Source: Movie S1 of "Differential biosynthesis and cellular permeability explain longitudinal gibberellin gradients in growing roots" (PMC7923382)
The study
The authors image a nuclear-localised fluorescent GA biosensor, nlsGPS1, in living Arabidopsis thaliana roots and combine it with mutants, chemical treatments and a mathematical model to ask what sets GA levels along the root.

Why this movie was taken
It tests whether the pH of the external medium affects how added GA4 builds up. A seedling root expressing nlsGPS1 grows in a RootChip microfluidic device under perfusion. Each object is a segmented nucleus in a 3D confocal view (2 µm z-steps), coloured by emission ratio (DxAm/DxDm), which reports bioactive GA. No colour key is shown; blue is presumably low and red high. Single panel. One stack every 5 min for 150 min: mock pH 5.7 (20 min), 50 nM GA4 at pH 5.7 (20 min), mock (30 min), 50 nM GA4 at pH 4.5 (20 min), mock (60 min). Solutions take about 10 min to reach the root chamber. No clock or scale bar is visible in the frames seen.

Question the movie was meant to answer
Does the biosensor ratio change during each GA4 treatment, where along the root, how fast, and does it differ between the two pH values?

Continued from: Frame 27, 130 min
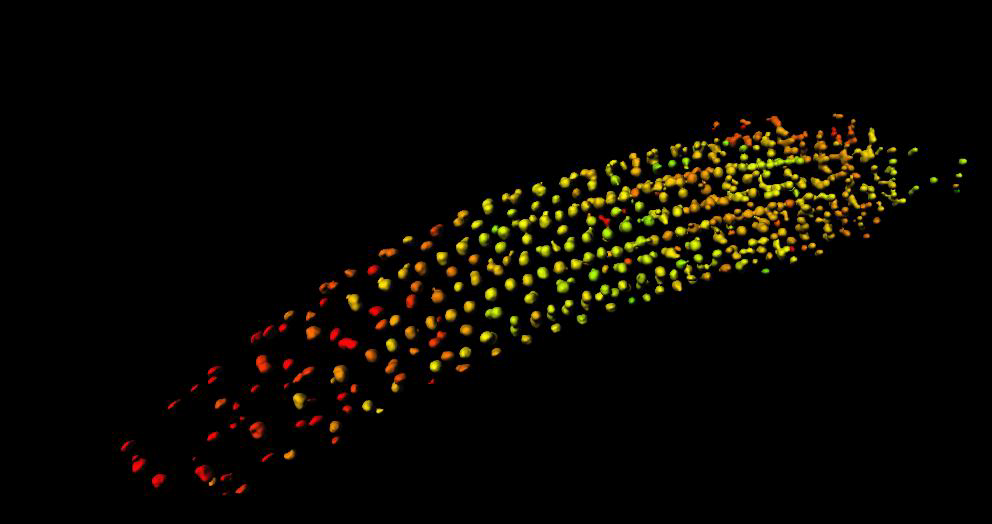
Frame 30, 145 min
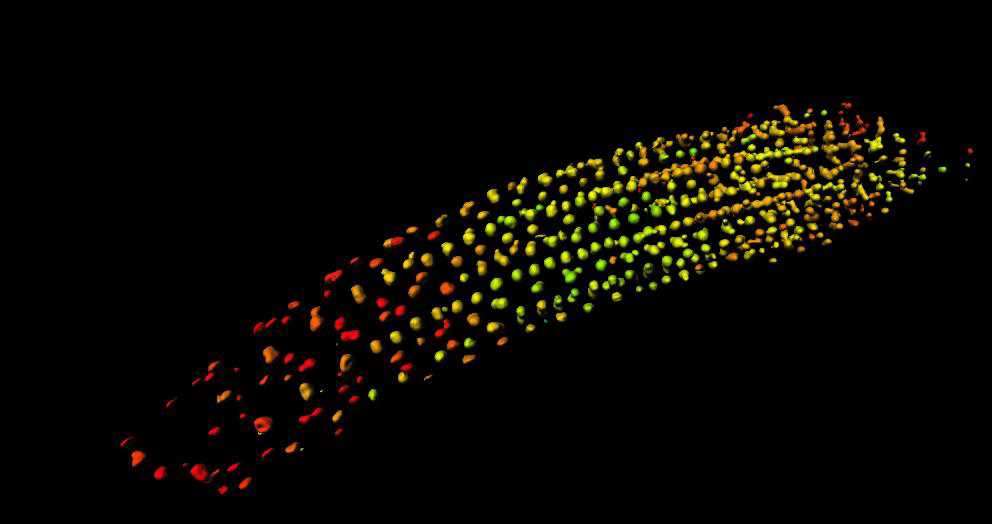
The root still holds most of its added GA4 after about 45 min of expected mock, with at most a slight decline in the shootward division zone. Followed individually, about four in five nuclei there drift lower between 130 and 145 min, but by only 1-2% of the displayed nlsGPS1 range; this adds slightly to the dip seen at 130 min. The higher meristem files tipward of them, and much of the cap, stay raised. Elongating nuclei shift both ways and the most shootward remain near the display limit, which could hide loss there.

Local breakdown by GA 2-oxidases, export, or dilution as cells begin to enlarge could each lower GA4, but so small a drift could also be slow sensor release or a gradual change in signal. It therefore says little about why the plateau persists elsewhere.

Meristem and cap nuclei still advance further than the most shootward ones, so elongation continues, but the elongating tissue stretches at only about a third to a half of its initial pace. The distal cap's isolated high nuclei come and go, so they show no new uptake.

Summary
The root takes up gibberellin differently in each zone, and keeps most of what it takes up; nlsGPS1 reports the result. At 0–30 min its endogenous gradient was stable, low in the division zone and higher in elongating cells. GA4 at pH 5.7 raised the elongating cells at 35–40 min and brought the most shootward to the display limit by 45 min. The division zone rose modestly by 50 min, so the gradient steepened. Filling continued to about 65 min and then levelled off, with little sign of loss.

GA4 at pH 4.5 raised the elongating cells by 85 min. The division zone filled mainly at 85–95 min, with its largest step at 85–90 min, outer files first, and much of its contrast with the elongating cells disappeared. After a small drop at 105 min, most cells kept their raised ratios through 145 min of nominal mock. Easier passive entry of protonated GA4, followed by anion trapping, would explain this; slow sensor release may also contribute. The acidic medium also made the root stretch about four to eight times faster at 80–105 min. Growth then fell back to its initial pace and, by 130–145 min, to about half or less of it.

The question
The movie answers this largely for the division zone. The ratio rises clearly during both treatments. At pH 5.7 the response begins within about 5 min of expected arrival, strongest in elongating cells, with a weaker, later division-zone rise (35–50 min, nearly complete by 65), about 12% of the displayed range. At pH 4.5 the division zone starts slightly at 85 min and gains more than 40% by 100 min; compare 50, 90 and 105 min. So GA4 accumulation there is faster and larger at the lower pH. Elongating cells cannot be compared, because many are already near saturation.

Companion movies answer two objections. When pH 4.5 GA4 came first, the division zone rose as strongly from an untouched baseline. In pH 4.5 mock without GA4 it shifted by only about 3%. The colour key visible in one companion runs from low blue to high red. Each order is still shown in only one root.

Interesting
First, the final profile dips in the shootward division zone, below the files tipward of it (105–145 min). Cells nearing elongation may break down or export GA4, or dilute it by growth. I am fairly confident of the dip in this root, but not of its slight deepening, and the companion root given acid first shows no such dip. Imaging GA 2-oxidase mutants through the same pulse would test breakdown.

Second, stretches of some crowded meristem files rise from low to among the highest between 90 and 105 min, while the tipward stretch of one of these files stays lower. Cells may differ in permeability or retention, but confidence is low, because merged nuclei share one averaged ratio. Cell-type markers and single-nucleus segmentation would help.

Third, elongating tissue stretched far faster from 80–85 min, when acidic medium was due, and slowed after its expected removal. Both companion roots also accelerate when pH 4.5 medium arrives, one without GA4, so I am confident that acid, not GA4, drives it; acid-induced wall loosening is the probable mechanism. Growth in acid may also affect GA4 by diluting it, so cell-length tracking with the ratio would be useful.

